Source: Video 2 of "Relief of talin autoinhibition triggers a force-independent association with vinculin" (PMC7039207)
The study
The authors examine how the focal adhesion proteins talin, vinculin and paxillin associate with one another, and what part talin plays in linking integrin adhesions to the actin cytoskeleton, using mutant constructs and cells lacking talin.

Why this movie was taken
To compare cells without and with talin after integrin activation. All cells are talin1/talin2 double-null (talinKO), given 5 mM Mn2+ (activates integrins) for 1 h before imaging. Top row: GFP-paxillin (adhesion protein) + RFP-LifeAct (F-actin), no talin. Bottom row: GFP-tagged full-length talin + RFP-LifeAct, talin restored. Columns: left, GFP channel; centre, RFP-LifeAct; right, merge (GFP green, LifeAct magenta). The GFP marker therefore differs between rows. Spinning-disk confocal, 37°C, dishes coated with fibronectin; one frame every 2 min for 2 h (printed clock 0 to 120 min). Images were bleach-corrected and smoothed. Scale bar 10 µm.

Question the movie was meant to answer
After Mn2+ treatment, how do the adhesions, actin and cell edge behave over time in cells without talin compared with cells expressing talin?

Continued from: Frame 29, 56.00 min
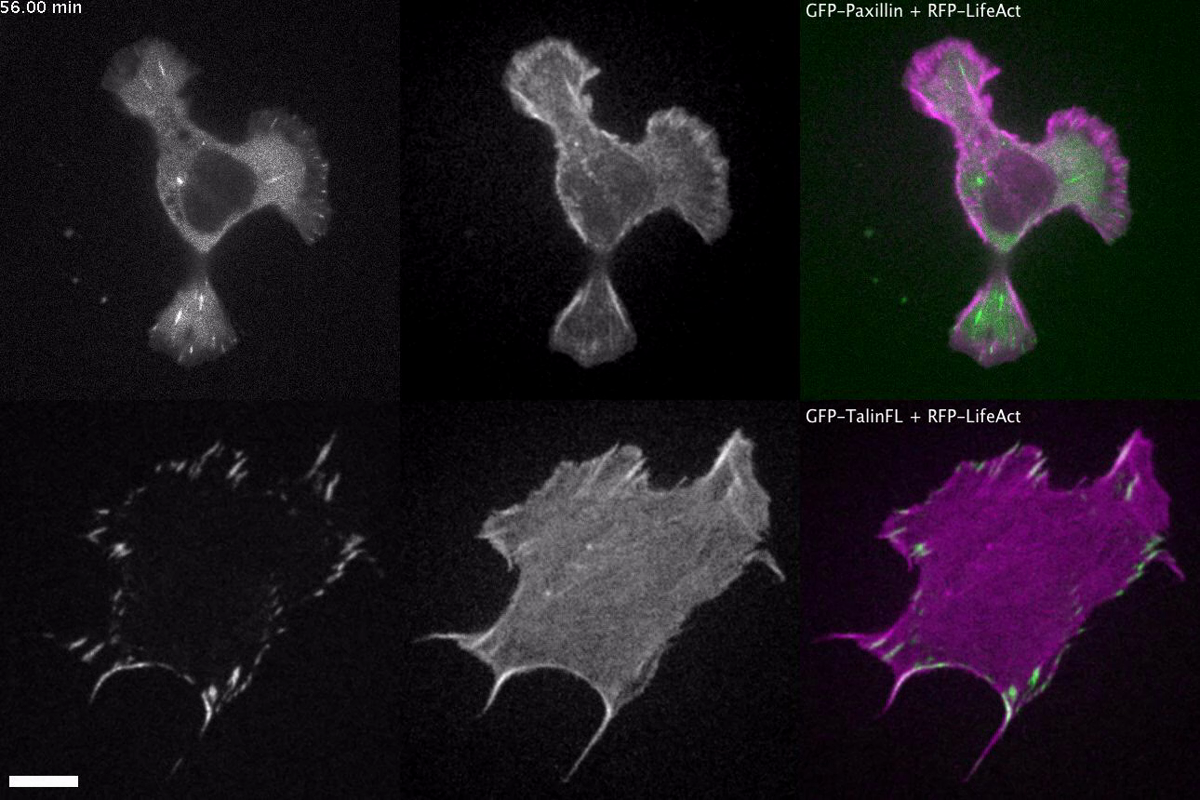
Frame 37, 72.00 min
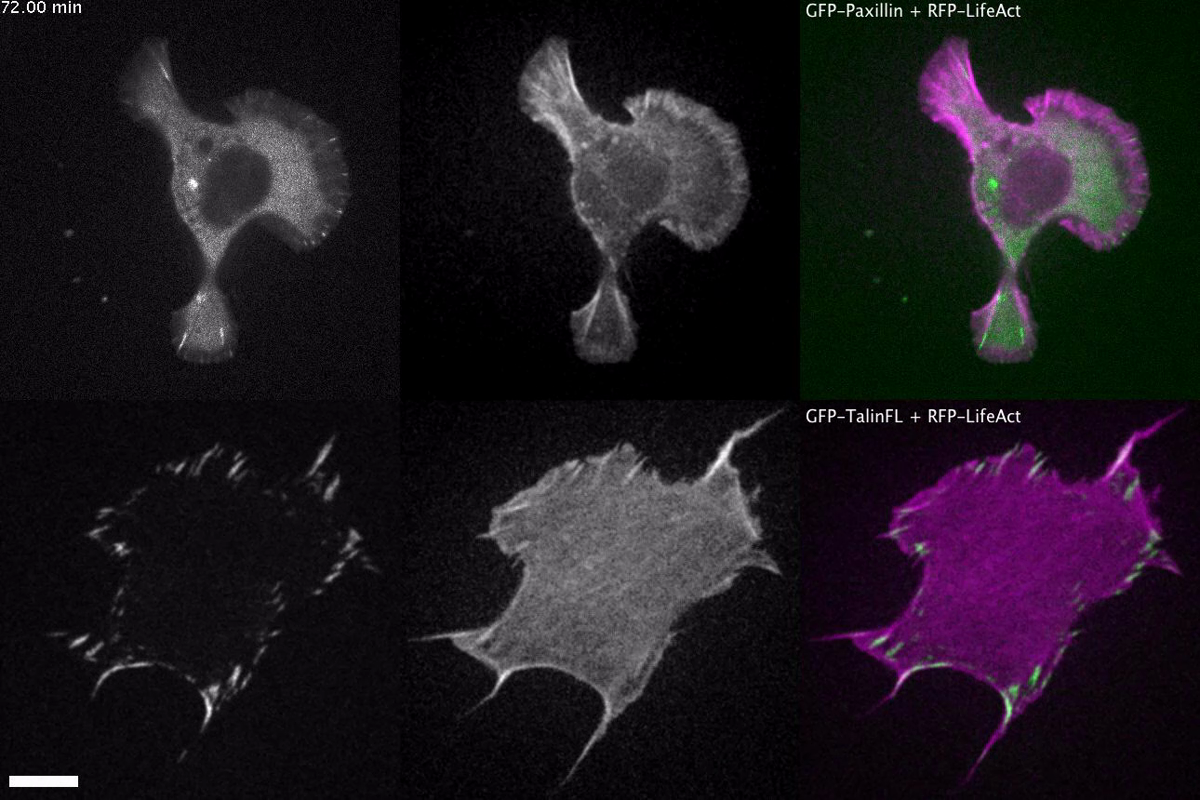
Without talin, the cell sustains one protrusion while losing and rebuilding another. The flank crescent widens from roughly 18 to 22 µm across and advances about 2.5 µm, with fine radial LifeAct ribs and small paxillin dots at its rim; the nucleus shifts about 2.5 µm toward it. This qualifies my stress on rapid loss: talin-free lamellae can persist, probably when polymerisation outpaces withdrawal. The upper lobe, by contrast, shrinks to LifeAct-rich spikes by 64 min, then refills into a fan by 70–72 min. One edge of it now carries a paxillin streak alongside a LifeAct bundle. In the lower fan, too, long paxillin streaks come to lie on the LifeAct-rich sides, most clearly at 58 and 68 min. Adhesion and actin can therefore align without talin, though this doesn't show load-bearing. The lower neck briefly widens at 70 min and pinches again. The old remnant specks remain.

With talin, a web beside the spike retracts by 62 min, refills from 66 to 70 min and withdraws again by 72 min. Meanwhile the spike lengthens to about 7 µm beyond its own talin streak. Outward growth suggests a filopodium rather than a passive retraction fibre. Most talin adhesions barely move.

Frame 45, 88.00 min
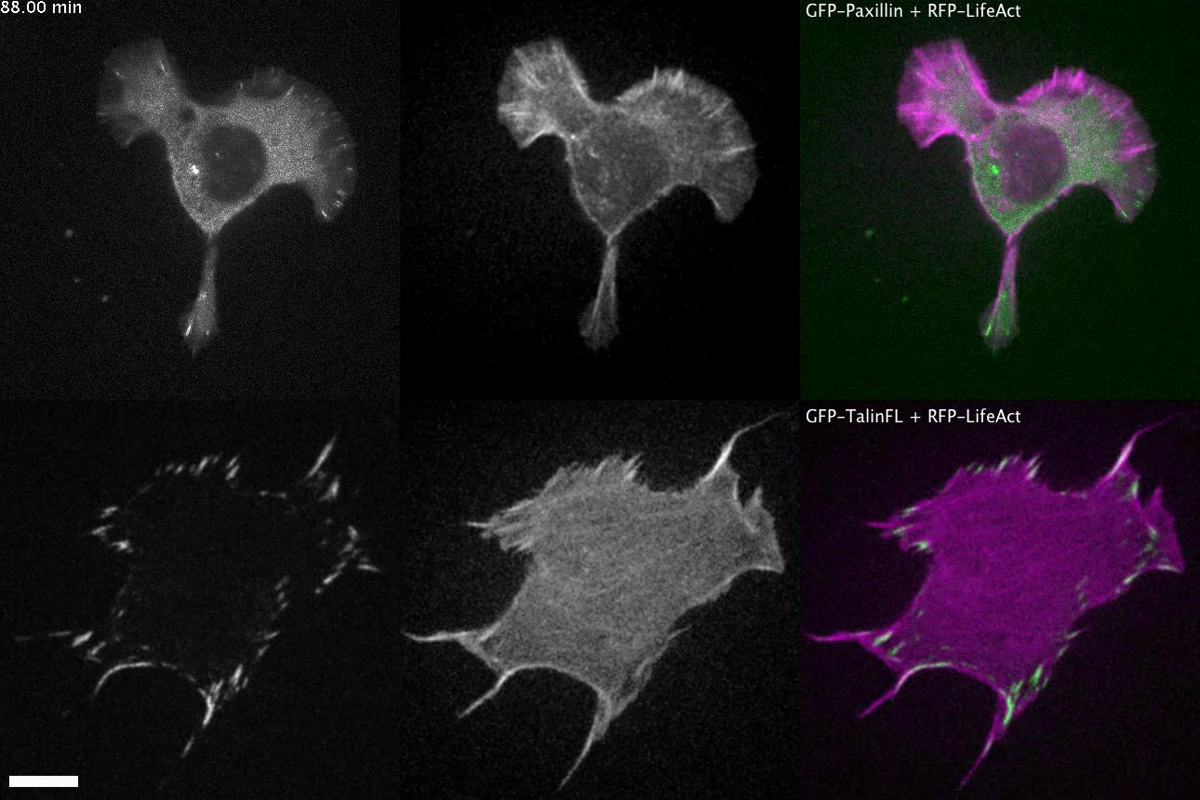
Without talin, the cell redistributes its spreading among the three fans instead of stabilising all of them. The lower fan refans briefly at 80 min, then shrinks to a narrow tip. Its paxillin streaks, many of them overlapping LifeAct along the fan's sides, keep nearly the same place but cover about half as much area by 88 min as at 80 min. As the body draws up by about 4 µm, the fan's neck lengthens into a LifeAct-lined tether. Mn2+-activated integrins are therefore probably still gripping while tension stretches the tether, but the adhesions are shrinking, and failing protrusion would also narrow the fan.

The flank crescent's lower wing breaks into ragged spikes at 80 min and withdraws, so even this long-lived lamella is vulnerable. Its remaining rim gains coarser radial LifeAct ribs and short paxillin streaks. Meanwhile the upper lobe widens sideways into a fan with its own ribs and streaks. Adhesions and actin therefore still assemble together locally, but whether they are mechanically linked remains open.

With talin, most adhesions hold. Those along one edge creep inward by roughly half a micrometre as that edge retracts into serrations between spikes, so anchors can yield slowly with the edge. A lamella fills a nearby corner by 88 min.

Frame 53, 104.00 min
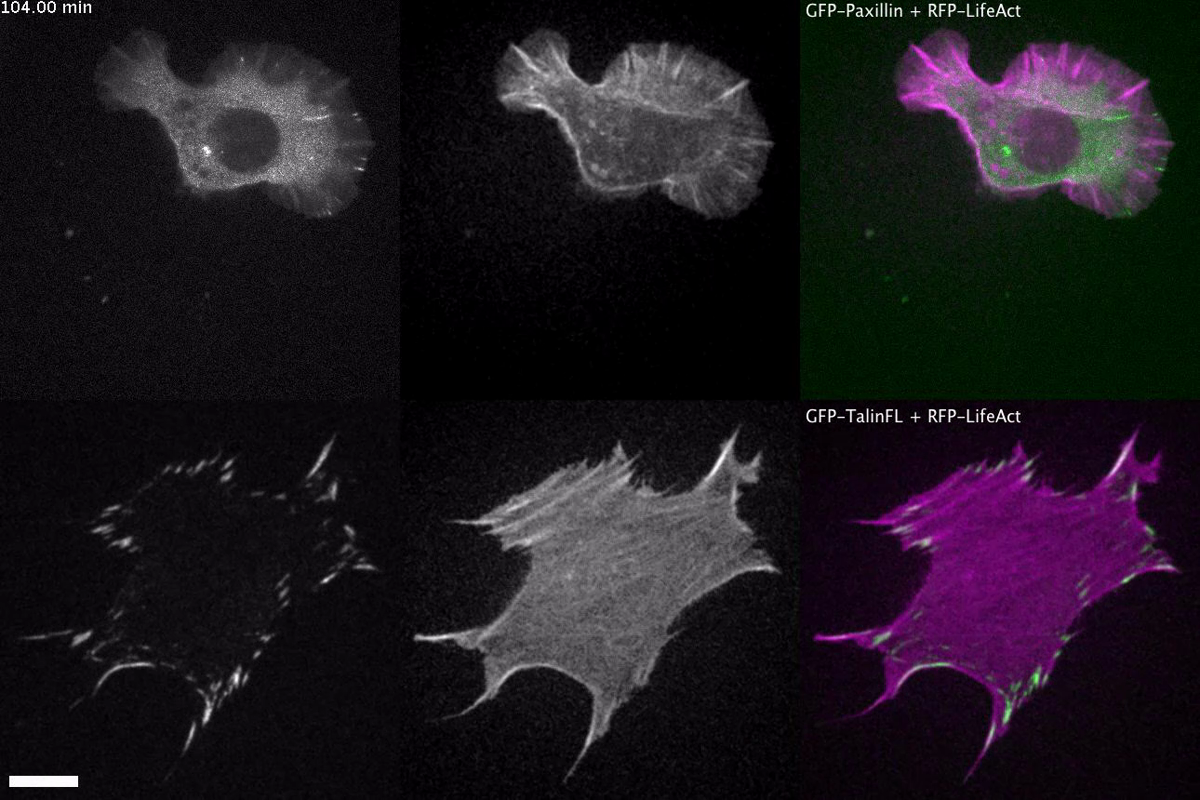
Without talin, the cell loses its lower foothold and becomes lopsided, with most of its spreading on the flank lamella. Adhesion goes first: the bright paxillin streak at the fan's tip is present at 90 min but gone by 92 min, while LifeAct still fills the fan. The fan then shrinks to a thin tail by 94 min, and by 96 min tether and tail are gone and the body's pointed end has rounded up, as expected if the tether was under tension and then let go. Faint paxillin specks remain along the path of the inner tail, not where the bright streak had been; they could be residual adhesions or torn membrane. One older remnant speck also shifts by about 2 µm between 90 and 96 min, so not every speck is firmly fixed.

By 96 min the flank lamella has also refilled its lower wing. It then keeps its breadth through 104 min, with radial LifeAct ribs. The nucleus moves about 4 µm, mostly away from the lost foothold and about 2 µm toward the flank; half of this comes within 4 min of the release. Losing one anchor therefore probably lets the body recoil, although the nucleus was already moving.

With talin, the long spike shortens to near its talin streak by 98 min, a web beside it fills and then withdraws, and a neighbouring corner narrows to a spike. Most adhesions stay put, and parallel LifeAct bundles leading to one adhesion cluster become clearer, consistent with actin anchored through talin.

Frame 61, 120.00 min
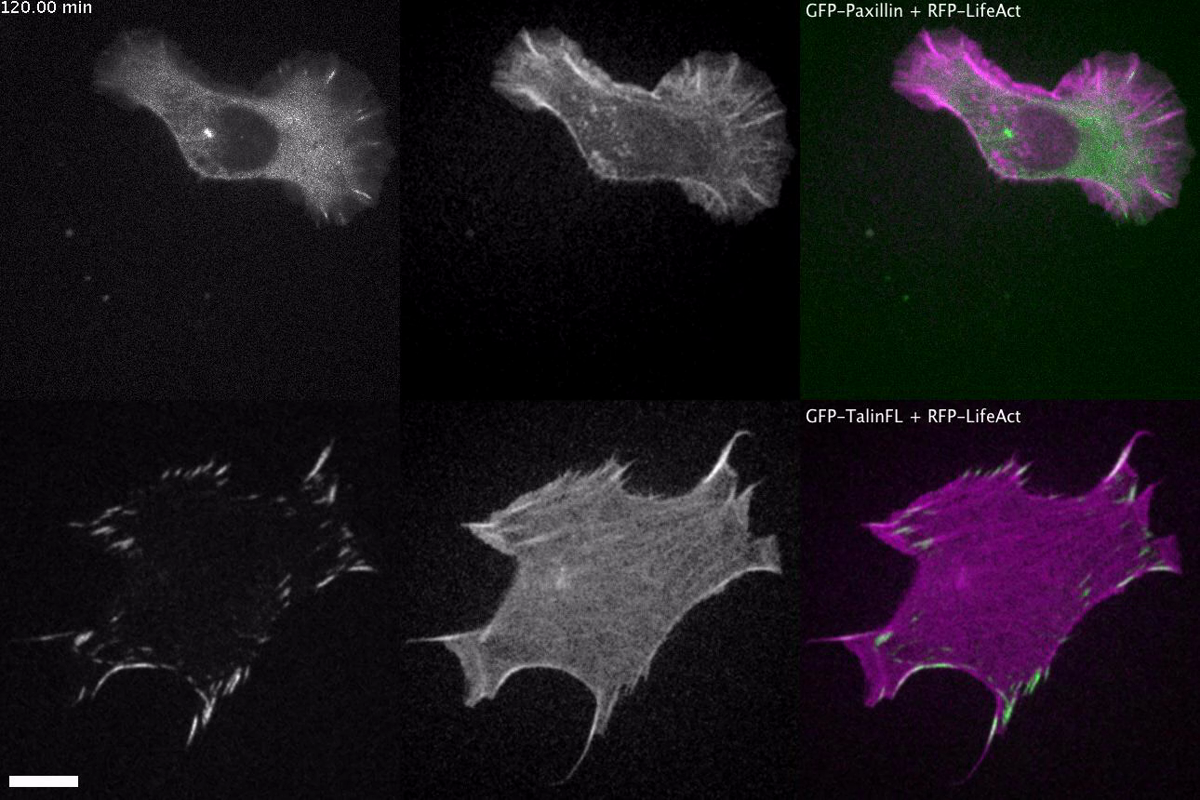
Without talin, the cell re-forms as two actin-rich ends joined by a waist. The flank lamella's upper wing withdraws by 110 min and leaves a constricted base by 112 min, while the upper lobe's neck thickens with LifeAct-rich ruffles. The flank then refans by 120 min, its rim about 3 µm further out with radial LifeAct ribs. The nucleus barely shifts this time, so the cell is stretching rather than clearly migrating. The flank's paxillin streaks occupy new sites, suggesting turnover, yet the abandoned specks do not move further.

With talin, most adhesions keep their places while spikes shorten, curl or fill with web, and lamellae widen two corners. The streaks along the serrated edge creep inward again, by less than 1 µm. Over the whole movie such creep and turnover add up: only about a third or fewer of the first frame's adhesion sites are still occupied, although the outline and the main corners remain recognisable.

Over two hours, Mn2+-activated integrins thus support paxillin assembly and attachment without talin, but any one spread region is transient. The talin-null cell gives up about 7–9% of its footprint every 2 min against about 3% with talin, yet its total area changes little, so it relocates its spreading rather than shrinking. Talin probably stabilises it by coupling adhesions to actin, although one cell per condition and no force measurement leave the mechanism inferred.

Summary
Integrins hold fibronectin, and talin normally links them to F-actin, so actin flow and myosin pull bear on fixed points. Mn2+ activates integrins directly, though only partly replacing talin's activating role in other talin-null cells (PMC4749545), so it shows mainly what remains when the actin link is missing.

Without talin, the cell still assembled paxillin streaks and LifeAct-rimmed lamellae but repeatedly lost them. Lobes collapsed within 2 min at the start, and fans spread, split and withdrew through 40 min. Paxillin specks stayed behind after the sheet had gone. From 56 to 72 min the flank lamella persisted and enlarged, so collapse was not inevitable. The lower foothold stretched into a tether, lost its tip adhesion by 92 min and let go by 96 min, and the cell ended with two actin-rich ends. Its total area changed little, so spreading was relocated rather than lost.

With talin, the cell stayed broadly spread. Its corners remained recognisable for two hours, but adhesions were not permanent: most held over 16 min, while creep, loss and new assembly left about a third or fewer of the first sites occupied at the end. The edge formed arcs, spikes and webs between these anchors, probably because talin lets adhesions resist actin-based pull.

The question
The movie answers the behavioural question clearly for these two cells. Without talin, paxillin adhesions form, but actin protrusions and the edge are unstable: compare the lobes at 0 and 18 min, the crescent at 40 min, three necked fans at 72 min and two ends at 120 min. About 7–9% of the footprint is lost every 2 min, against about 3% with talin, and 38% of the starting area is still covered at 120 min, against 86%. Collapse of Mn2+-induced lamellipodia was also reported in other talin-null fibroblasts (PMC4749545).

It only partly answers why. Force was not measured, weaker integrin activation could add to the missing actin link, and the GFP markers differ, so paxillin and talin lifetimes are not strictly comparable. With one cell per condition and no pre-Mn2+ frames, generality and the effect of Mn2+ itself remain untested.

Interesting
1. Talin-null paxillin specks persist through 120 min. Two stay in place and a third jumps about 2 µm when the tether fails; one of the fixed specks keeps a weak LifeAct signal, the others little or none. They could be integrin complexes still gripping fibronectin, or torn membrane. Persistence is certain, identity is not. Membrane and active-integrin labels, paxillin FRAP and Mn2+ washout would help separate these.

2. In the restored cell, talin lines a concave edge almost continuously at 40, 72 and 120 min, along a LifeAct arc whose apex stays within about 1 µm for two hours. Talin may bind this actin bundle away from adhesions, or the edge may carry a curved adhesion; the fixed position mildly favours the second. I am confident of the overlap, not the cause. Integrin co-labelling with TIRF, and talin lacking actin-binding sites, would test it.

3. Talin-null paxillin sometimes aligns with actin. In the lower fan, the fraction of paxillin streak area lying on LifeAct varied from about a quarter to three quarters and was often 60–70% from 68 to 88 min; in the restored cell, about 80% of talin lay on LifeAct in each of three frames. Flank ribs overlap paxillin less. Another protein may provide a weak actin link: the kindlin-associated ILK–PINCH–parvin complex can bundle F-actin (PMC6203859). The alignment may also be incidental. I am confident of it in the lower fan and unsure of any link. Traction microscopy, actin-flow speckle tracking and depletion of kindlin, ILK or tensin would test it.

